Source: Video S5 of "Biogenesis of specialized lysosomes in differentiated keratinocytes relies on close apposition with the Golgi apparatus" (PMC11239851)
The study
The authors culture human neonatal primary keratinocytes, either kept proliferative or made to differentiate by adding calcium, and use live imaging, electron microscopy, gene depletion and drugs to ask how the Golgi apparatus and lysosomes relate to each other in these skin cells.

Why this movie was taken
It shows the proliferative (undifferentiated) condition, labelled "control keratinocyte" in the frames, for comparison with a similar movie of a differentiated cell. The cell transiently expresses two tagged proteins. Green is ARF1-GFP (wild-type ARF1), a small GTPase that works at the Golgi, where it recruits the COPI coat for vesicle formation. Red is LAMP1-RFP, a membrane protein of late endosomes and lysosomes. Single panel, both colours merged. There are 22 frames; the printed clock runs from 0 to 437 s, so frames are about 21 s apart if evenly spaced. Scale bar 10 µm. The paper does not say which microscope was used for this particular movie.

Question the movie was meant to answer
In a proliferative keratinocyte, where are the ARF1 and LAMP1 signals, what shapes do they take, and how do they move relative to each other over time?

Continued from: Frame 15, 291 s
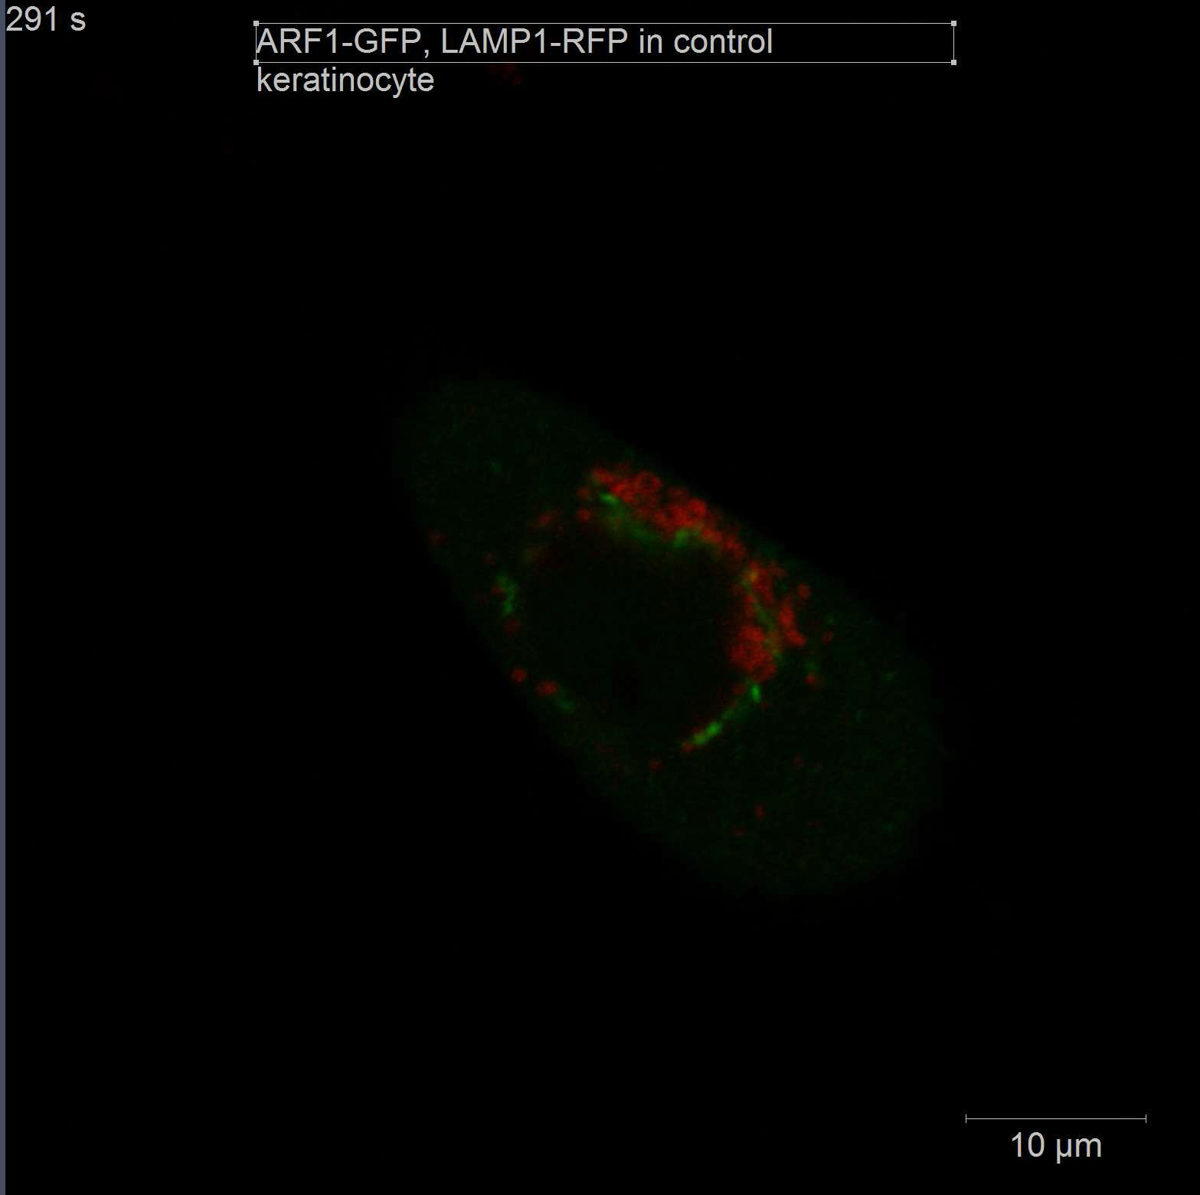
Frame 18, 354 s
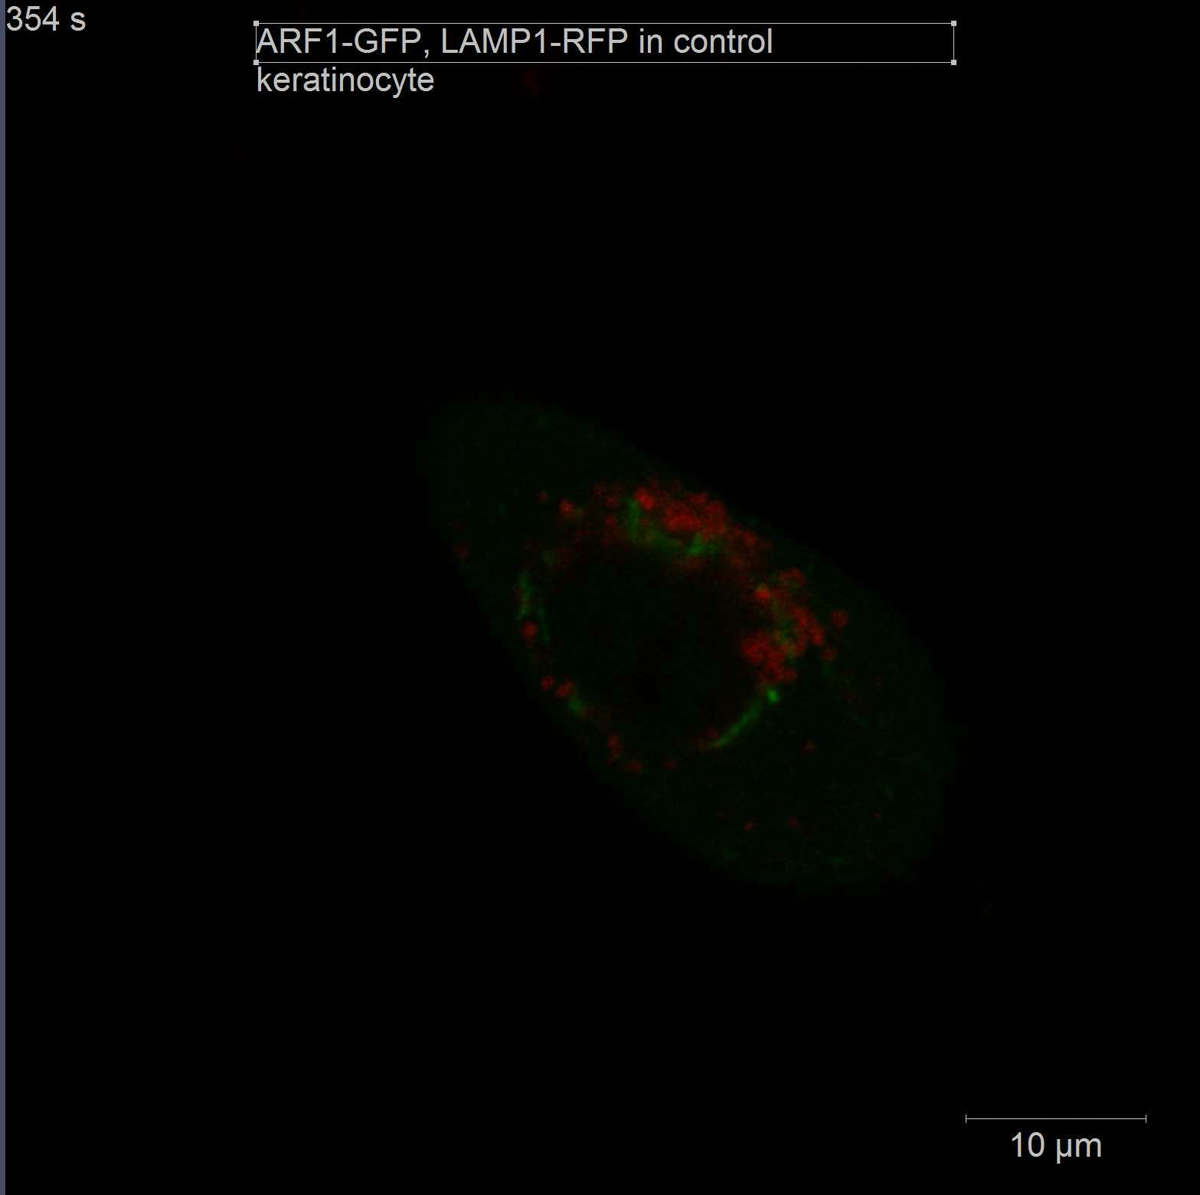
The Golgi elements keep their courses while lysosomes come and go beside them. The ARF1 strand below the largest cluster thins into an almost continuous line about 4 µm long, with a bright bead at its cluster end. LAMP1 disappears from along its middle by 312 s, leaving most of the strand free of lysosomes and again favouring an independent Golgi element. A dim LAMP1 spot nevertheless stays at its far tip.

The ARF1 crescent stays on the nuclear side of its LAMP1 vesicles and by 354 s looks like a shallow cup. These vesicles split into two groups at 312 s, close up by 333 s, then a few lie separated toward the narrow end, probably through short motor-driven moves. A LAMP1 ring partly edged by ARF1 appears in the largest cluster at 333 s but is not distinct by 354 s, so lasting fusion is not supported.

On the opposite nuclear rim, the ARF1 patch draws out into thin strands with a LAMP1 vesicle beside it. Both markers dim overall, consistent with bleaching or defocus, and a spot outside the cell again moves with it, indicating drift.

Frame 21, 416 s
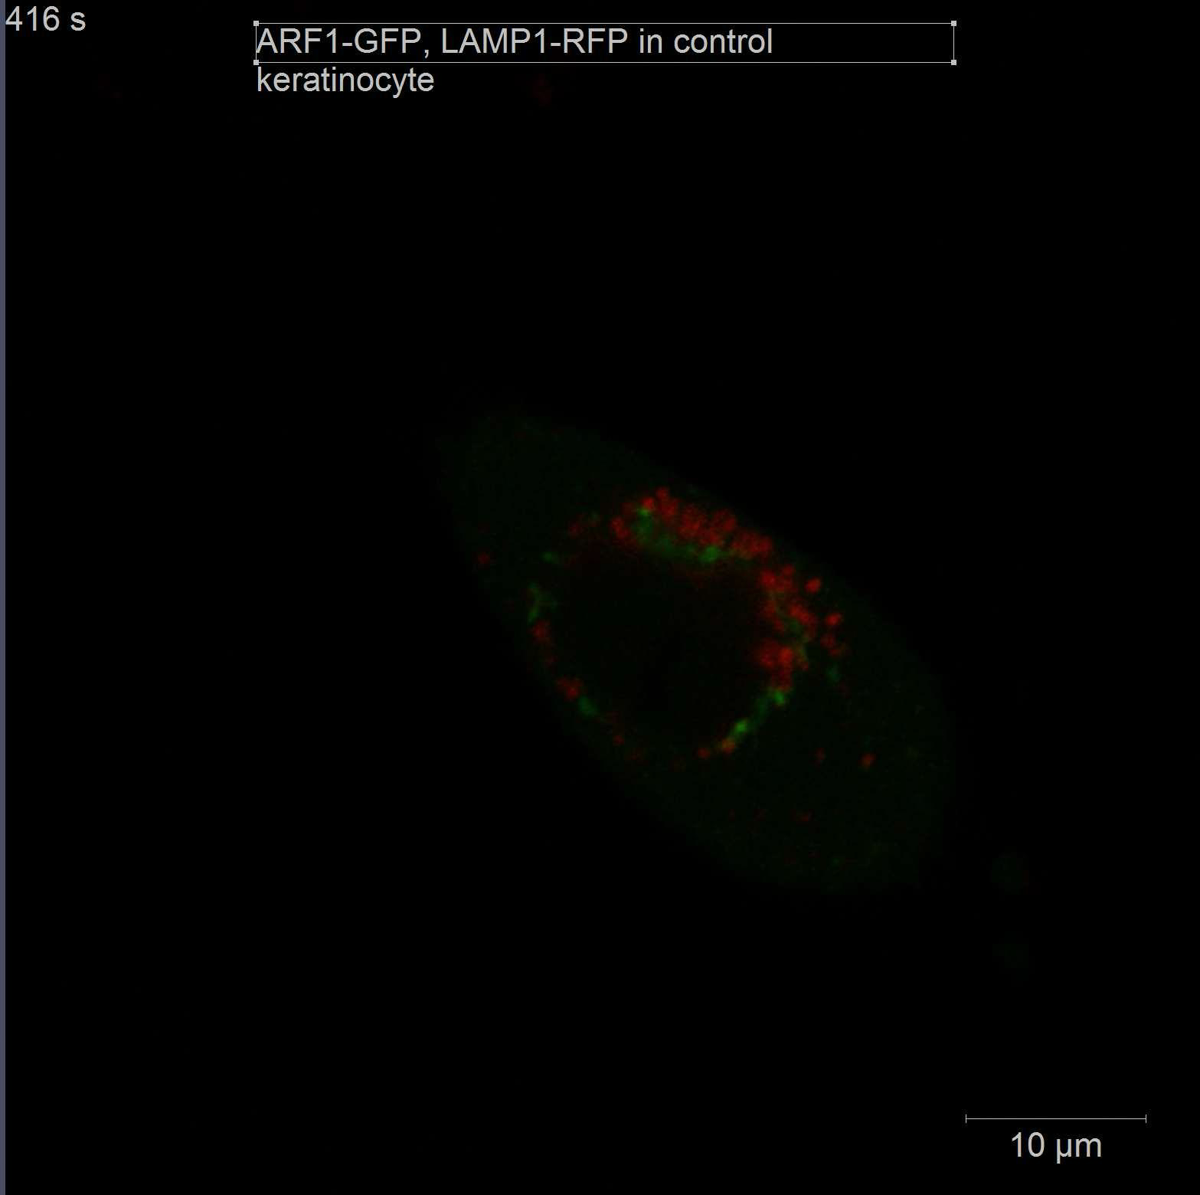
The Golgi strand below the largest cluster changes from a smooth line to a chain of beads while holding its course along the nuclear rim. It is still nearly continuous at 375 s, but by 395 s ARF1 concentrates at both ends, and at 416 s separate bright beads remain. ARF1 gathering into membrane domains, or a thin element breaking up or dipping out of the section, could cause this. LAMP1 at its far tip is weak at 375 s, strengthens by 395 s and overlaps ARF1 at 416 s, so a lysosome there moves closer or comes into focus. Passing contact fits, though fusion cannot be excluded.

The ARF1 crescent broadens by 395 s and keeps its nuclear-facing position, while its LAMP1 vesicles line up along the outer side toward the largest cluster. There, several vesicles separate outward and a small ARF1 element persists just beyond them. A brighter LAMP1 vesicle joins the few dim ones in the broad end from 395 s, having either moved there or entered the section.

Just beyond the broad end, rounded bodies 2–3 µm across appear: one at 375 s, another at 395 s and two at 416 s. At their brightest they match the cytosol and contain no ARF1-bright or LAMP1 organelles. They are probably blebs cut by the section away from their necks, or shed cell fragments, and suggest that the cell surface is becoming unstable.

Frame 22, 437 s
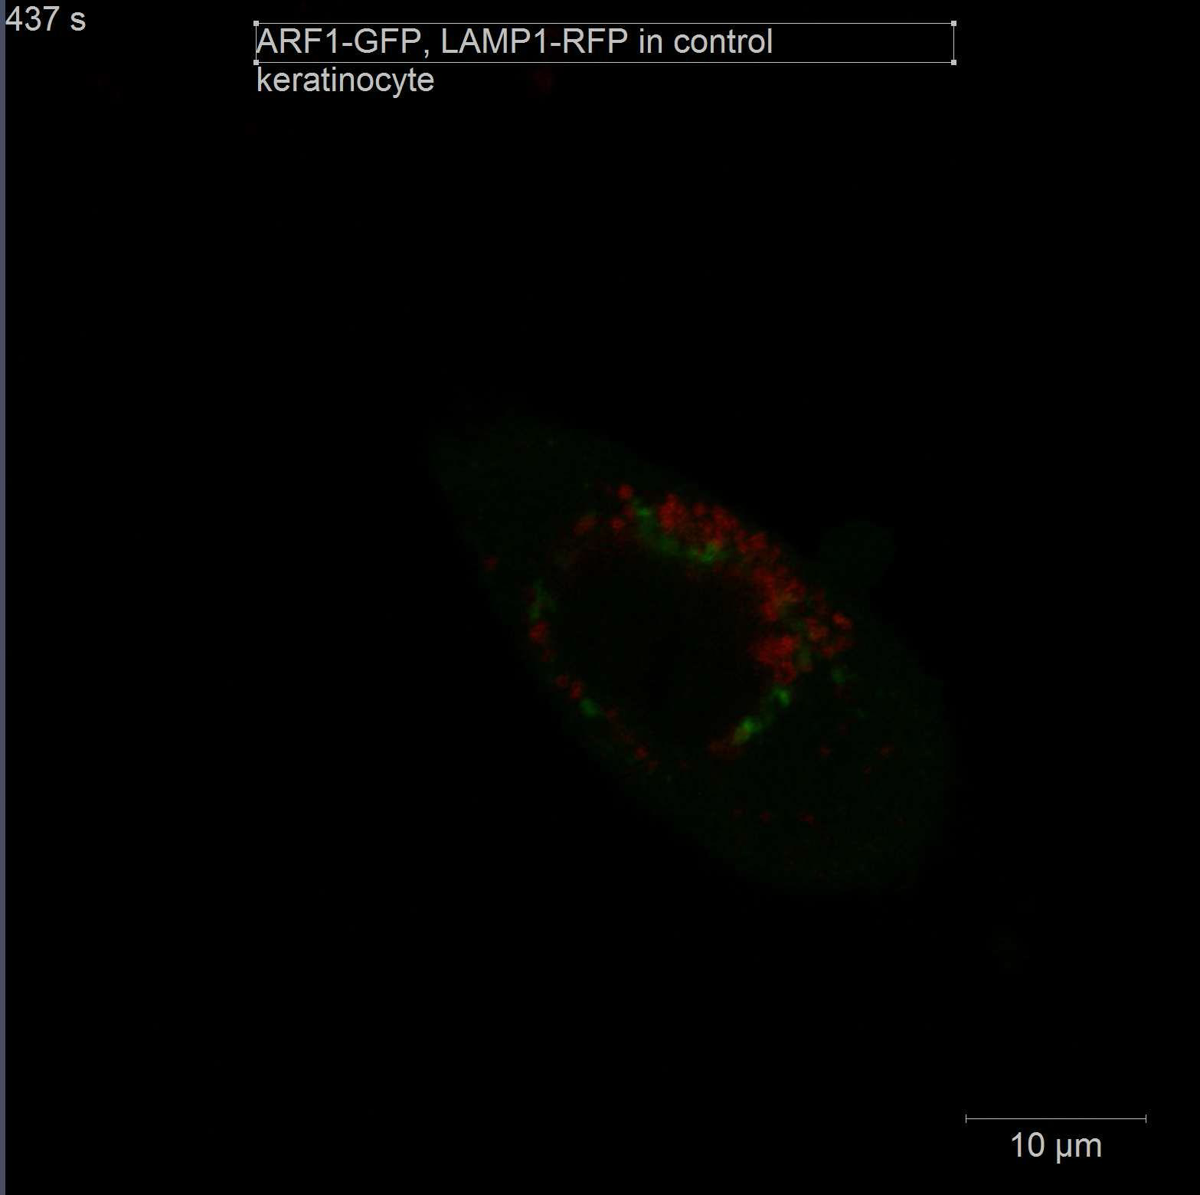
The keratinocyte pushes out a rounded protrusion about 4 µm across beside the largest Golgi–lysosome cluster, all within 21 s. It holds only the dim ARF1 haze, at nearly the cytosol's brightness, and no distinct LAMP1 vesicles, so cytosol has filled it without organelles. This fits a bleb, where pressure lifts plasma membrane off the actin cortex; a thin ruffle would be expected to look dimmer and less round. Of the two rounded bodies beyond the broad end, one is gone and the other has faded, as expected if blebs come and go or leave the section.

Inside, lysosomes again close the gap between the crescent's outer row and the largest cluster, forming an almost continuous LAMP1 band, while the crescent keeps its nuclear-facing side. The beaded strand resolves into two main ARF1 bodies with a fainter gap between them; the far one still partly overlaps LAMP1, so this overlap has lasted at least 21 s without proving contact.

Over seven minutes, Golgi elements in this proliferative cell largely hold their perinuclear courses, while lysosomes regroup alongside them. ARF1 and LAMP1 stay closely apposed with limited local overlap, and nothing demonstrates merging.

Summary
In this proliferative keratinocyte, the Golgi and lysosomes share the space around the nucleus as close but largely separate neighbours. Soluble ARF1 fills the cytoplasm, while membrane-bound ARF1 marks probable Golgi elements along the nuclear rim. At 0 s these are compact bodies and fragments with LAMP1 vesicles crowded against them. By 104 s the brightest mass appears as smaller pieces, and by 188–229 s as a curved strand between two lysosome groups. Below it, ARF1 beads join into a strand by 146–167 s, which is thin and almost continuous at 354 s and beaded again by 416 s. An ARF1 crescent keeps to the nuclear side of its lysosomes. The lysosomes cluster, spread and regroup, probably by motor-driven moves, into a band that is nearly continuous at 291–333 s, gapped at 395 s and rejoined by 437 s. Overlaps are local, and overall no greater than crowding alone would give. A ruffling lamella beyond the broad end disappears by about 271 s; rounded, cytosol-filled bodies appear there from 375 s, and a bleb-like protrusion follows at 437 s. Cytosolic ARF1 loses more than four fifths of its brightness, mainly by bleaching, while membrane ARF1 roughly keeps pace with it. Drift and a probable change in section level limit finer readings.

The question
The movie answers the question partly. Location is clear: both markers lie mainly around the nucleus, with dim ARF1 also in the cytoplasm (0, 229 and 437 s). Shapes are fairly clear: ARF1 forms bodies, strands, beads and a crescent, plus fine dots and tubules in the broad end; LAMP1 forms vesicles in clusters and, early on, one large endolysosome (0–104 s). Relative movement is only partly resolved: Golgi elements hold their courses while lysosomes rearrange beside them (229–437 s), but 21 s intervals prevent tracking of individual vesicles. Overlap at 84–104, 271 and 416–437 s shows proximity, not proven contact or fusion. Displacing one marker by about 0.5 µm leaves overlap almost unchanged, so the markers mix closely without coinciding. This is one cell; the differentiated counterpart is a separate movie.

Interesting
1. Local layering. At the ARF1 crescent, lysosomes lie about 1 µm farther from the nucleus than ARF1 through most of the movie, whereas in the largest cluster they lie on both sides of the strand. The Golgi may be tethered nearer the nucleus there, or lysosomes may collect on its trans side. I am confident of the layering at the crescent in this section, but not of the cause; the companion GRASP65 movie of a proliferative cell shows no consistent layering around the nucleus. Z-stacks with cis- and trans-Golgi markers, then nocodazole, would test it.

2. Reversible beading. The lower ARF1 strand goes from beads to a line and back (84–437 s), while its length falls from about 5.5 to 4 µm. ARF1 may gather into domains on a continuous membrane, or the element may break and rejoin. Confidence is moderate, since focus could contribute. Fast volumetric imaging with a Golgi membrane protein, plus COPI, would separate these.

3. Lamella loss, then blebbing. The lamella, once reaching 8–9 µm beyond the broad end, is lost mainly between 167 and 271 s. The narrow end draws 1–3 µm toward the nucleus, depending on how its dim edge is drawn, and rounded bodies appear from 375 s before the 437 s protrusion. Rising contractility or light stress could explain this sequence, and the heavy bleaching shows that the light dose was not small. A section moving upward could remove the lamella too, and the nuclear outline does look smaller late on. The bleb is probable. Lower light doses, z-stacks, a membrane and actin marker, and myosin inhibition would test this.

